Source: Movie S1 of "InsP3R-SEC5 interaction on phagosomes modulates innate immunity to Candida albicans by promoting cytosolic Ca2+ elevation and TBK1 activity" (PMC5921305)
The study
The authors study how mouse macrophages respond to the fungus Candida albicans, and ask what the InsP3 receptor (a calcium channel of the endoplasmic reticulum) and the protein SEC5 do in phagocytosis and immune signalling.

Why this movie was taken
It is part of the first description of cytosolic calcium in bone marrow-derived macrophages (BMDMs) from C57BL/6 mice, cultured with C. albicans at 37°C; no inhibitor or gene manipulation is mentioned for this movie. Cells are loaded with the calcium dye Fura-2 AM; the 340/380 ratio goes up when calcium goes up. No fungal label is mentioned. Top: live ratio image, colour scale from blue (0.509) through green (about 1.0) to red (1.75), with a circled measuring region marked 1. Bottom: the 340/380 ratio plotted against time, apparently for region 1. The time axis covers 0 to 15 min, about 2 s per frame over 450 frames; the caption gives a 30 min co-culture, so how the axis relates to adding the fungus is unsure. No scale bar.

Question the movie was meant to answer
Does cytosolic calcium in a macrophage change during its encounter with C. albicans, and if so, when and for how long?

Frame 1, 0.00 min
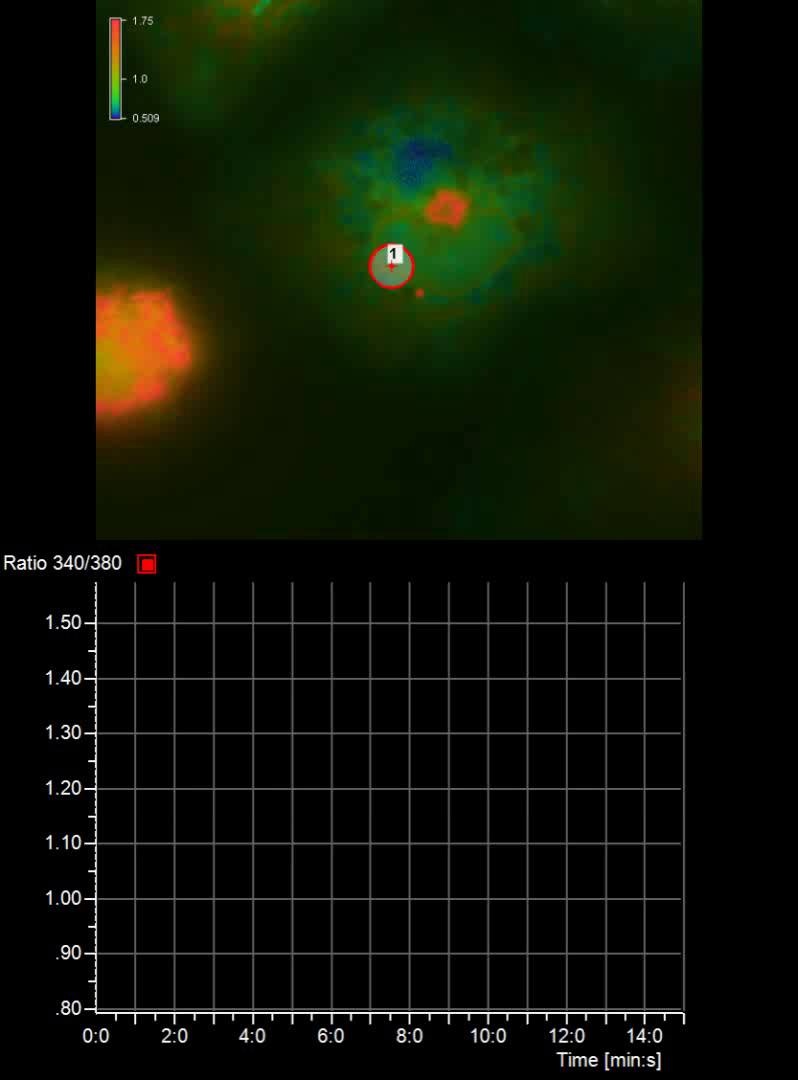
The central macrophage appears to be at or near resting calcium: its Fura-2 ratio sits mostly around or below 1.0 across the body, and the plot is still empty, so this is one snapshot and not yet a baseline. A resting macrophage keeps cytosolic calcium near 100 nM by pumping it into the endoplasmic reticulum and out across the plasma membrane. In other work, fungal wall β-glucan engages Dectin-1, and Syk then activates PLCγ2, which makes InsP3; InsP3 receptors release ER calcium, and store-operated entry can prolong the rise. The movie asks whether meeting C. albicans triggers such a signal, and whether it is a spike, a series or a plateau.

The cell looks well spread, with a smooth oval area beside region 1 that is probably the nucleus, surrounded by grainier cytoplasm. A compact high-ratio body next to it could be dye trapped in an organelle, or an autofluorescent particle such as a yeast; with no fungal label, contact or uptake cannot be established. The patch of lowest ratio may likewise reflect uneven dye or organelles rather than a true calcium gradient. A rounded neighbour at the edge already has a high ratio throughout, so it is probably activated or losing calcium control; cells here are not synchronised.

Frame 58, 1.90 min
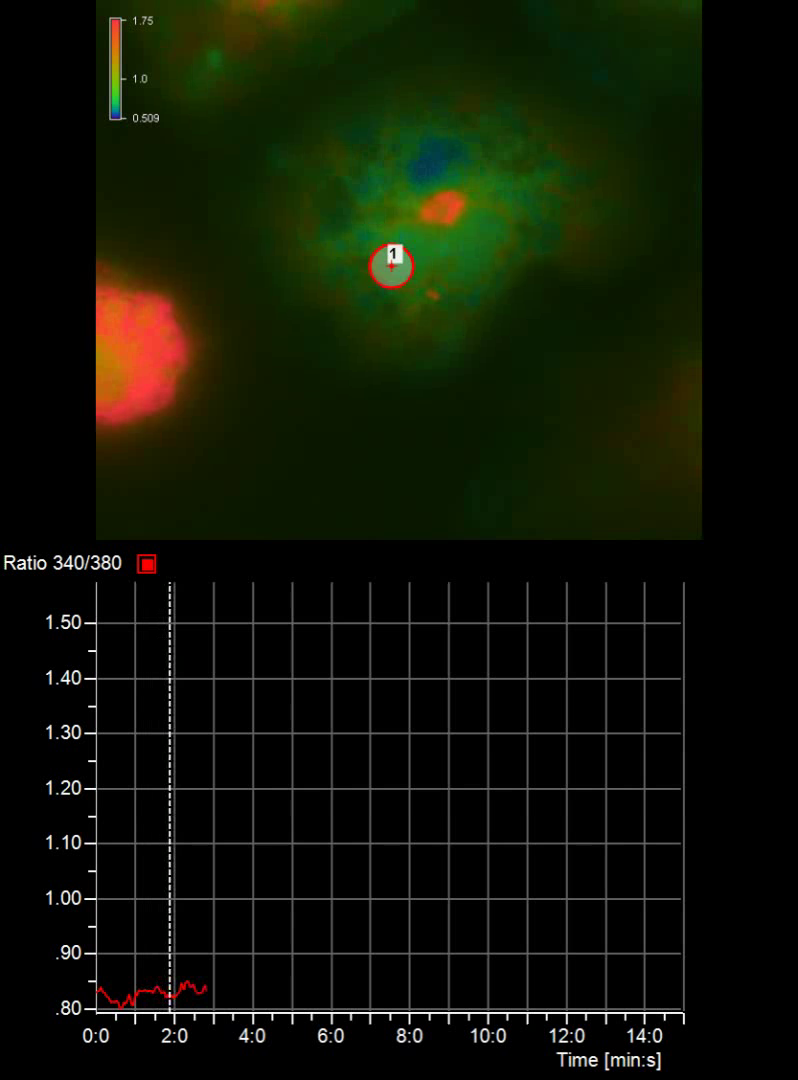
The central macrophage holds resting calcium while cells around it already spike. Region 1 stays between about 0.80 and 0.85, with a shallow dip near 0.6 min; the trace, drawn almost a minute ahead of the cursor, remains flat to about 2.8 min. Such wavering is probably noise or cytoplasm shifting under a fixed region, so pumps and leak appear balanced.

Two other macrophages lie partly in view past the low-ratio patch. The one nearer the rounded neighbour jumps from about 1.0 to 1.4 across its visible body at 0.9 and again at 1.6 min, each for about 10 s; the farther one rises at 1.3 min. These brief, unsynchronised spikes fit each cell firing its own store release, and they begin with no such signal in the measured cell.

The central cell is not inert: its margin reshapes and dark, vacuole-like patches shift, so motility or membrane traffic proceeds without a detectable global rise. The high-ratio body stays beside the probable nucleus, its identity open.

The rounded neighbour's ratio fluctuates between about 1.4 and 1.7, peaking near 0.75 min and dipping near 1.5 min, so its high calcium is still being moved in and out.

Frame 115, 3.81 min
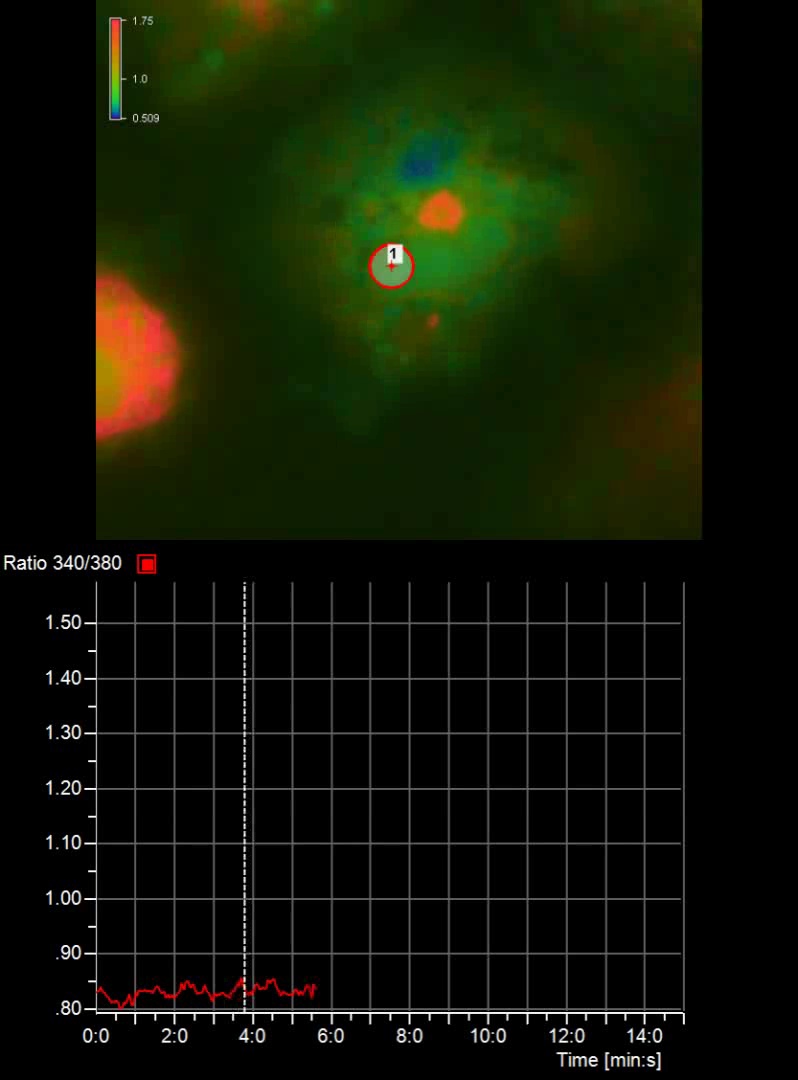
The central macrophage stays at resting calcium while it reshapes its edge. Region 1 keeps wavering between about 0.82 and 0.86, so there is still no sustained or global rise of the kind strong PLCγ2-InsP3 signalling would give. Small local releases outside the region could be missed.

From about 3 min the cell pushes a thin, faint lobe outward from the margin below region 1, and by 3.8 min it is clearer. This is probably a lamellipodium or ruffle driven by branched actin, which in other macrophages can form without a global calcium rise. No fungus is identifiable there, so it may be ordinary exploration.

A small high-ratio speck drifts from beside the probable nucleus toward this side, consistent with vesicle transport or cytoplasm being carried along. The larger body becomes rounder but stays in place.

The two macrophages past the low-ratio patch keep spiking out of step: the one nearer the rounded neighbour at 2.4 and more weakly at 3.5 min, the farther one at 2.0 and 3.7 min. The rounded neighbour stays high, fluctuating around 1.5-1.65. The plotted trace's lead over the cursor has grown to nearly 2 min.

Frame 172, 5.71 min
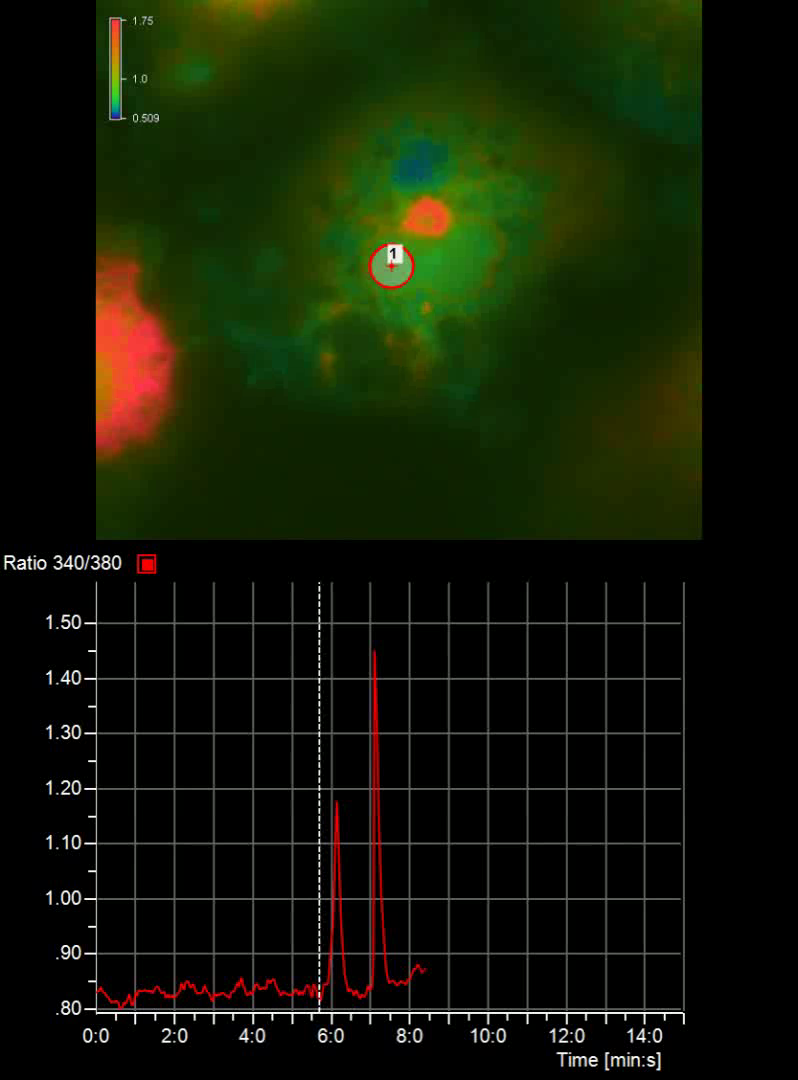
The central macrophage is still at resting calcium, about 0.82-0.85 at the cursor, while its exploratory lobe turns into an active, probably engulfing margin. From about 4.1 min the lobe spreads toward the neighbour, and by 4.7 min its cytoplasm rims rounded, dye-poor spaces, which enlarge by 5.4-5.7 min. These are probably macropinosomes or forming phagosomes, built by actin ruffles and membrane delivery; unlabelled yeast would also exclude dye, so cargo remains unproven. This weakens my "ordinary exploration" reading. Rim patches have a higher ratio, perhaps local calcium, though thin cytoplasm makes the ratio unreliable.

The trace, running ahead, already records two spikes: to about 1.18 at 6.1 min and 1.45 at 7.1 min, each back near baseline within about 30 s. The cell stayed low when the trace first jumped, so the image follows the cursor and these lie ahead. Such brief spikes suggest InsP3-driven ER release followed by rapid clearance, beginning after the remodelling.

The neighbour stays high, and its edge becomes ragged.

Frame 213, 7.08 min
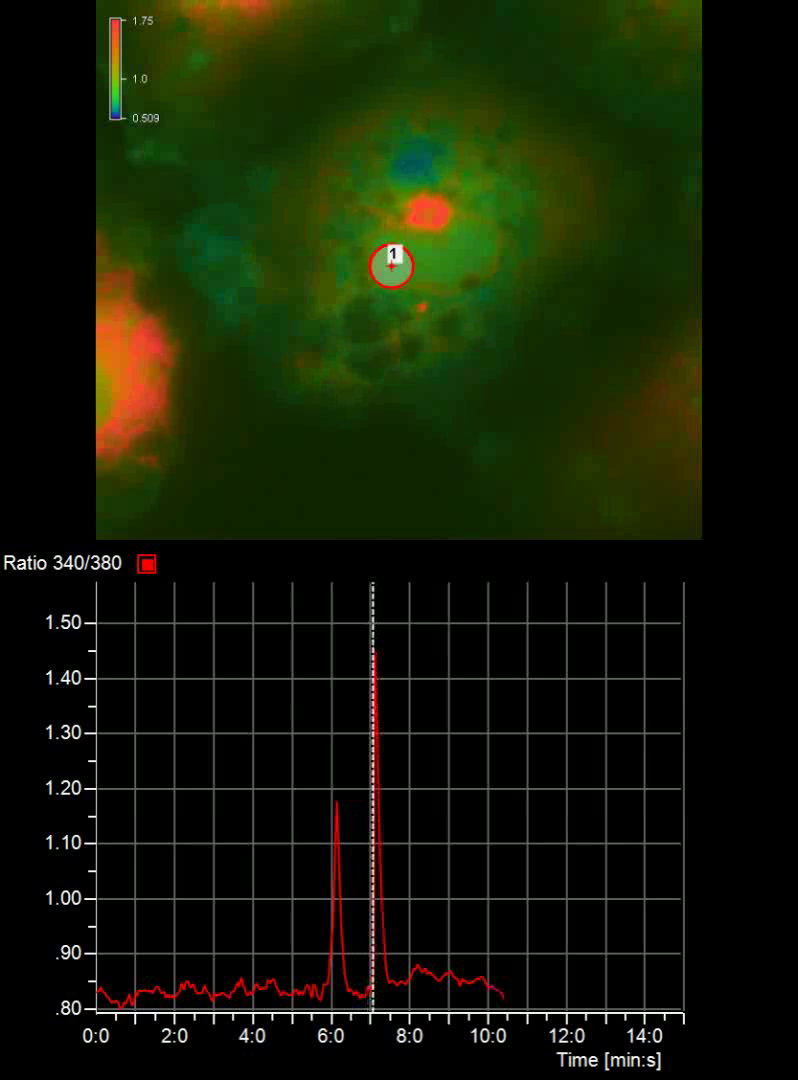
The central macrophage fires its first global calcium spike. The Fura-2 ratio climbs over about 12 s from 5.9 min to a peak near 1.18, and the cytoplasm, probable nucleus and vacuole-bearing lobe rise together; by 6.41 min it is back near 0.83. This cell-wide rise fits regenerative InsP3-receptor release, with SERCA and plasma-membrane pumps probably clearing it, though brief entry is not excluded. The high-ratio body and low-ratio patch also shift upward, so cytosolic signal contributes to both.

The two macrophages past the low-ratio patch spike near 5.95 and 6.1 min, close to this event, but they also fire at other times while the central cell rests, so a shared trigger is not shown.

Between spikes, the dye-poor spaces become more numerous and sharply rounded, consistent with macropinosomes or phagosomes sealing and moving inward. The higher-ratio rim patches largely fade, weakening the case for sustained local calcium there. A thin sheet reaches toward the neighbour at 6.4 min, then shifts away, so remodelling continues at resting calcium.

At 7.08 min the cell is still low, at the foot of the second spike. The neighbour fluctuates between about 1.45 and 1.6 and puts out a thin, rounded lobe carrying a small high-ratio speck. This could be a ruffle or a bleb, so damage is not established.

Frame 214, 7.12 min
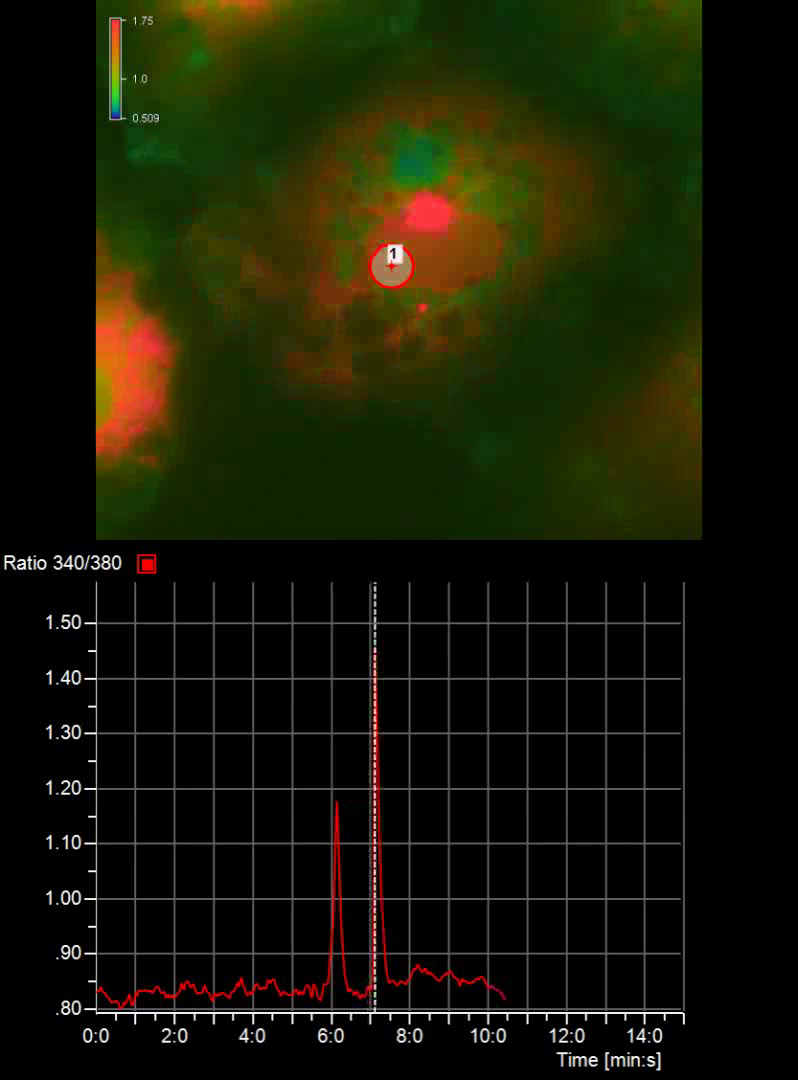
The central macrophage fires its second, larger global calcium spike, going from rest to near the plotted peak of about 1.45 within one roughly 2 s frame. The probable nucleus, spread cytoplasm and vacuole-bearing lobe all rise together. This abruptness fits regenerative InsP3-receptor release, in which calcium recruits neighbouring channels, although fast entry could look similar and any wave crossed too quickly to show its origin. The neighbour does not jump in step, so the spike belongs to this cell.

Region 1 lies at the nuclear edge, so its trace probably includes nuclear calcium, which equilibrates through the pores. Grainy cytoplasm beside the nucleus rises less, perhaps because organelle-trapped dye dilutes the signal. The faint area toward the neighbour also rises, suggesting it is a thin extension of this macrophage.

The dye-poor vacuoles keep their arrangement, so no engulfment step coincides visibly with the spike. The larger second peak may reflect more InsP3 or sensitised receptors.

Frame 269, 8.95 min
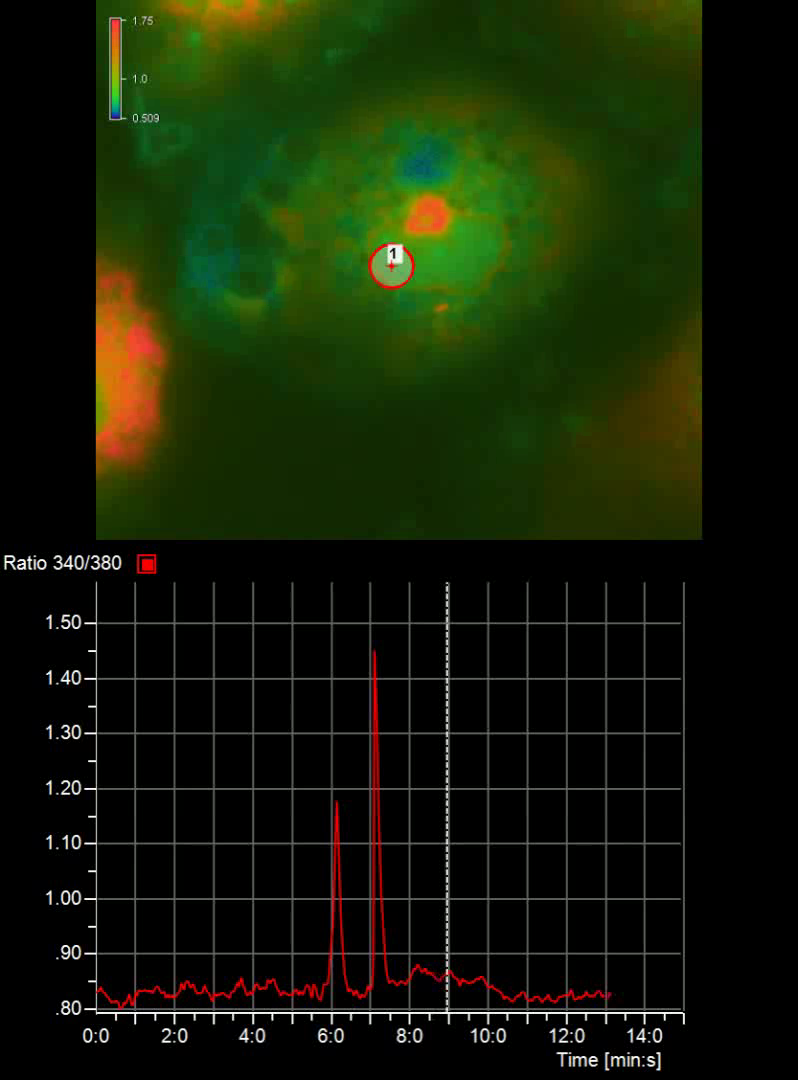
The central macrophage clears its second spike within about 20 s, with region 1 back near 0.86 by 7.42 min, so SERCA and plasma-membrane pumps are probably still outpacing release and entry. The trace then rises gently to about 0.88 near 8.2 min and is about 0.86 now. The probable nucleus and most of the surrounding cytoplasm stay at or below their pre-spike ratio meanwhile, and only a strip beside region 1 shares the rise. This favours cytoplasm shifting under the fixed region over a cell-wide store-operated plateau. The trace ahead settles near 0.82 with no third spike to about 13 min.

Remodelling continues after the calcium falls. The lobe below region 1 loses its sharp dye-poor spaces by about 8 min, through retraction, vacuole shrinkage or movement out of focus. Meanwhile a thin extension toward the neighbour becomes prominent, and by 8.95 min curved folds border a rounded dye-poor space. This resembles a macropinocytic or phagocytic cup, though closure and cargo are not shown. Its low outer and higher inner ratios may come from movement between the two excitations rather than a calcium gradient.

The neighbour steps down from about 1.5 to 1.4 near 7.7 min, still far above the central cell, while the two macrophages past the low-ratio patch keep spiking independently.

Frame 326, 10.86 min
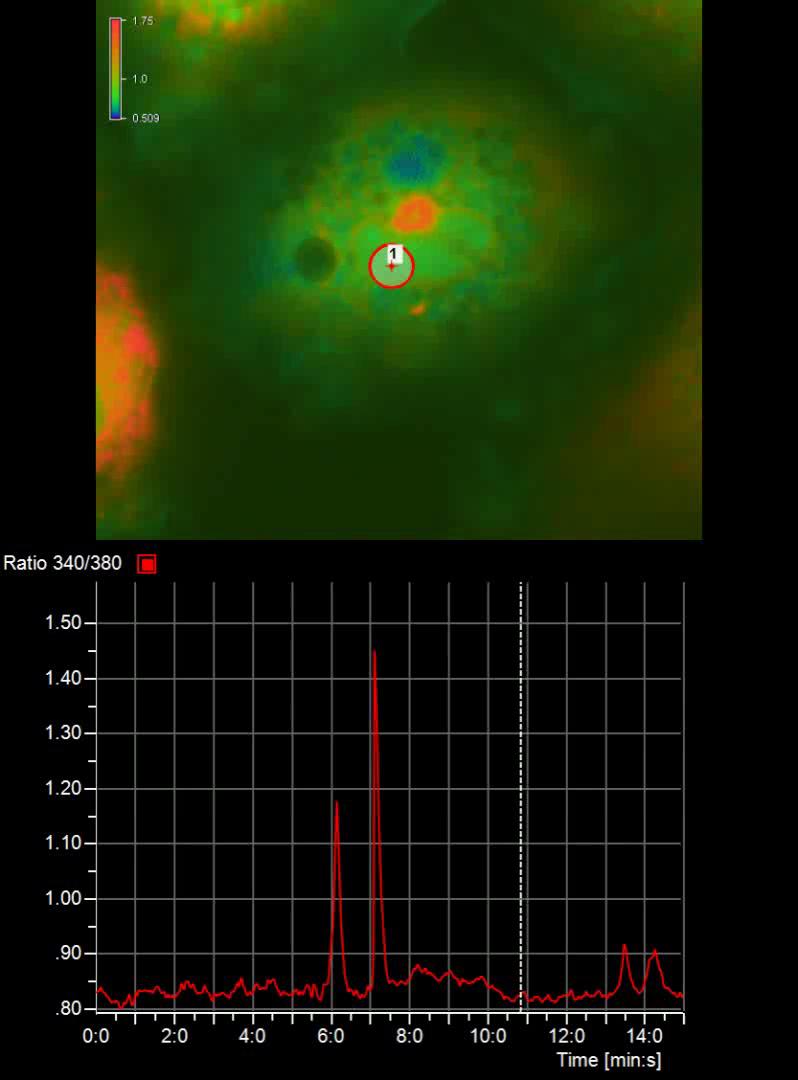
The central macrophage appears to complete an uptake event at resting calcium. The thin extension toward the neighbour withdraws from about 9.3 min, and the irregular dye-poor space behind its folds narrows, rounds up and moves toward the probable nucleus. By 10.6-10.9 min it is a single, sharply circular vacuole with dye-filled cytoplasm all around it. This strengthens the cup reading and suggests a sealed macropinosome or phagosome, drawn inward by retraction of the lamella and perhaps by dynein on microtubules. The membrane seal is not resolved, and unlabelled yeast or fluid would look alike inside.

Region 1 falls from about 0.86 to 0.82 by 10.5 min, as the probably local shoulder ends, so apparent closure and inward movement need no concurrent global rise. The trace ahead now adds two small rises, to about 0.92 near 13.5 min and 0.90 near 14.3 min, so signalling probably resumes weakly.

The neighbour, which has been holding near 1.37, fires a transient of its own to about 1.6 at 9.35 min and returns within about 15 s. A cell that can clear such a rise still has working pumps, which argues against simple calcium overload. The central cell does not follow it.

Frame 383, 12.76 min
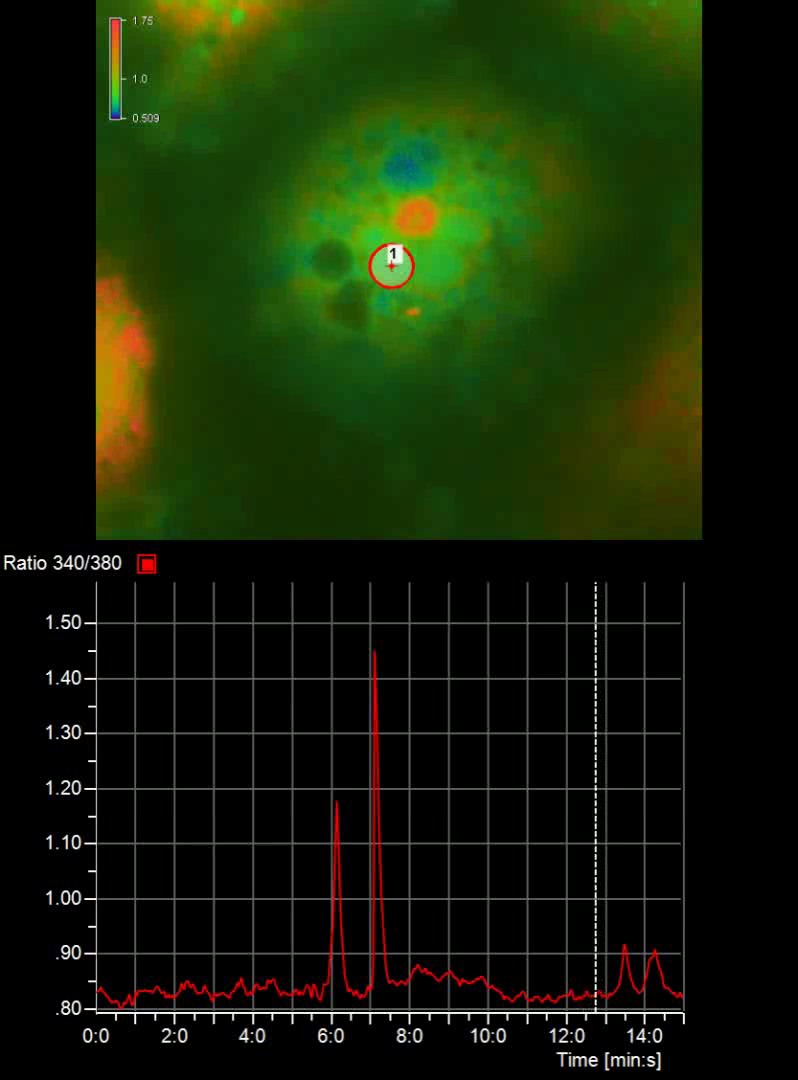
The central macrophage stays at resting calcium, about 0.82-0.83 in region 1, while it keeps one vacuole and gains a second dye-poor space. The first vacuole remains sharply circular and shifts slightly toward the probable nucleus as the nearby margin draws in, which fits inward transport or carriage by the contracting cytoplasm. Its diameter changes little. In other mouse BMDMs, M-CSF-induced macropinosomes lost about 80% of their volume between 5 and 15 min after stimulation [PMC9203271], so two minutes is too short to separate fluid from a solid cargo.

The second space is only a faint shadow at 12.1 min, then is distinct by 12.4 min beside the first, and is still angular at 12.8 min. It may be newly internalised membrane not yet rounded up, merging smaller vacuoles, or a fold coming into focus; no cup is seen closing. Below it, a faint thin lamella spreads from about 11.5 min, so actin remodelling probably continues.

The small rises plotted at 13.5 and 14.3 min still lie ahead. As before the first spike, vacuole changes precede calcium here, though this sequence does not prove a causal link.

The neighbour's level sinks toward 1.25, then it fires a brief transient to about 1.45 at 12.6 min. The macrophages past the low-ratio patch spike at separate times, and the central cell follows none of them.

